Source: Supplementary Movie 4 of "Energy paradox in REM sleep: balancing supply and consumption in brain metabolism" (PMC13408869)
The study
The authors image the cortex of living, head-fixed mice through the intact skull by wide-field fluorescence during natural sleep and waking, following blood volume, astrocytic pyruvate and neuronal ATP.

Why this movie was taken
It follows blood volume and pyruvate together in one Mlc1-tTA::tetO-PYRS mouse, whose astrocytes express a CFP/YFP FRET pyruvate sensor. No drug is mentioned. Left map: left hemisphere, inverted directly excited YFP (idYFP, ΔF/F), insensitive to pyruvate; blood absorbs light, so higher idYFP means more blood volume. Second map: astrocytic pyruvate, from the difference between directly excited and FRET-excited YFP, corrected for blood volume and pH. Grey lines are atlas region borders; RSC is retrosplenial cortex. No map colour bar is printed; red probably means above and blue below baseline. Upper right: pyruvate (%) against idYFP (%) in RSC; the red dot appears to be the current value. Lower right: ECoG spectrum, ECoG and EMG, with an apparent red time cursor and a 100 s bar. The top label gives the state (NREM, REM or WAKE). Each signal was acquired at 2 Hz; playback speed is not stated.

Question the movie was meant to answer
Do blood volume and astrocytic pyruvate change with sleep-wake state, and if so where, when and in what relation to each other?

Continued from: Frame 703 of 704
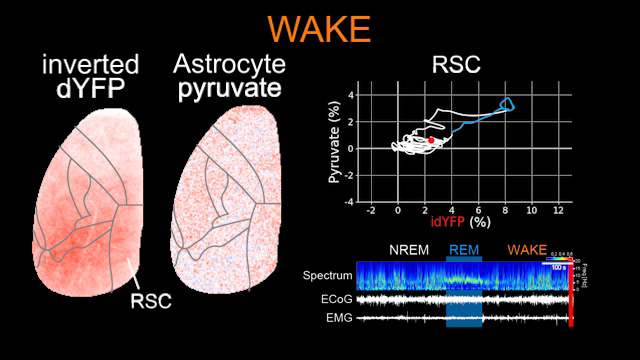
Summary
Cortical arterioles adjust blood volume to neuronal activity and arousal signals, while astrocytic pyruvate reflects the balance of glycolysis, lactate exchange, oxidation and export. Times are approximate, from the 100 s bar (about 1 s per frame). During NREM (0 to about 300 s), vessels filled and drained repeatedly, about 10 to 50 s apart, with RSC idYFP mostly between -0.4 and 3.5% and pyruvate within about 0.6% of baseline. Around REM entry both climbed, and by about 380 s RSC held near 8.6% idYFP and 3% pyruvate, after a pyruvate peak near 3.8%. Theta-linked activity probably raised RSC demand, while low noradrenaline and high acetylcholine favoured dilation. On waking, near 405 s, blood volume halved within about 13 s, as also reported in other mice [PMC7758068], but pyruvate stayed near 2.7% and rose briefly to 2.9%. It was still 1% near 505 s and returned to its NREM range by about 595 s, apart from one brief wave to 0.9% near 670 s, while the vessels resumed smaller swings.

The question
The movie answers this partly. In this mouse, both signals clearly change with state: REM combines the largest blood volume with the largest astrocytic pyruvate. Blood fills nearly all sensory and posterior cortex, whereas pyruvate concentrates in RSC (frames 319 and 379). Both begin rising just before the REM label, blood several seconds first. In NREM, RSC pyruvate follows blood volume with a delay of about 8 to 10 s (correlation about 0.6), so it looks inverse in short cycles (frame 247) and joint in a long one (frame 147). On waking they separate, and blood falls first (frames 419 to 505). With one mouse, one REM episode and one awakening, the movie cannot establish generality, and it cannot separate pyruvate production from removal. Leftover blood signal may contribute to small swings and to part of the REM rise: in the companion neuronal ATP recording, which uses the opposite subtraction, the signal falls in REM, the sign leftover blood would also give. That fall reverses within seconds of waking, so the slow pyruvate decay is not a shared optical effect.

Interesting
First, at about 1% idYFP, RSC pyruvate was near zero in NREM but 1% roughly 100 s after waking. Astrocytes may clear pyruvate slowly, or waking glycolysis may sustain it. I am confident of the lag, unsure of its cause. Blocking lactate/pyruvate transport or mitochondrial pyruvate uptake, with a lactate sensor alongside, could separate these.

Second, in REM lateral sensory cortex held at least 7.5% extra blood with under about 1% pyruvate for most of the time, while RSC at similar blood volume held 3% or more, and a small anterolateral patch even dipped below baseline. Astrocytes may follow local neuronal demand rather than blood supply: calcium imaging in other mice finds RSC and visual cortex more active and motor cortex suppressed in REM [PMC9653484]. I am confident of the pattern, less of the mechanism. Silencing hippocampal input to RSC and a pyruvate-insensitive control sensor would test it.

Third, some pyruvate rises moved from anterolateral to medial cortex within seconds as blood drained, and brief EMG bursts accompanied two of the NREM drains. Noradrenaline pulses during microarousals may constrict vessels and speed astrocytic glycolysis. I am fairly sure of the pattern, and the cause is a guess. Simultaneous noradrenaline imaging and locus coeruleus inhibition could test it.

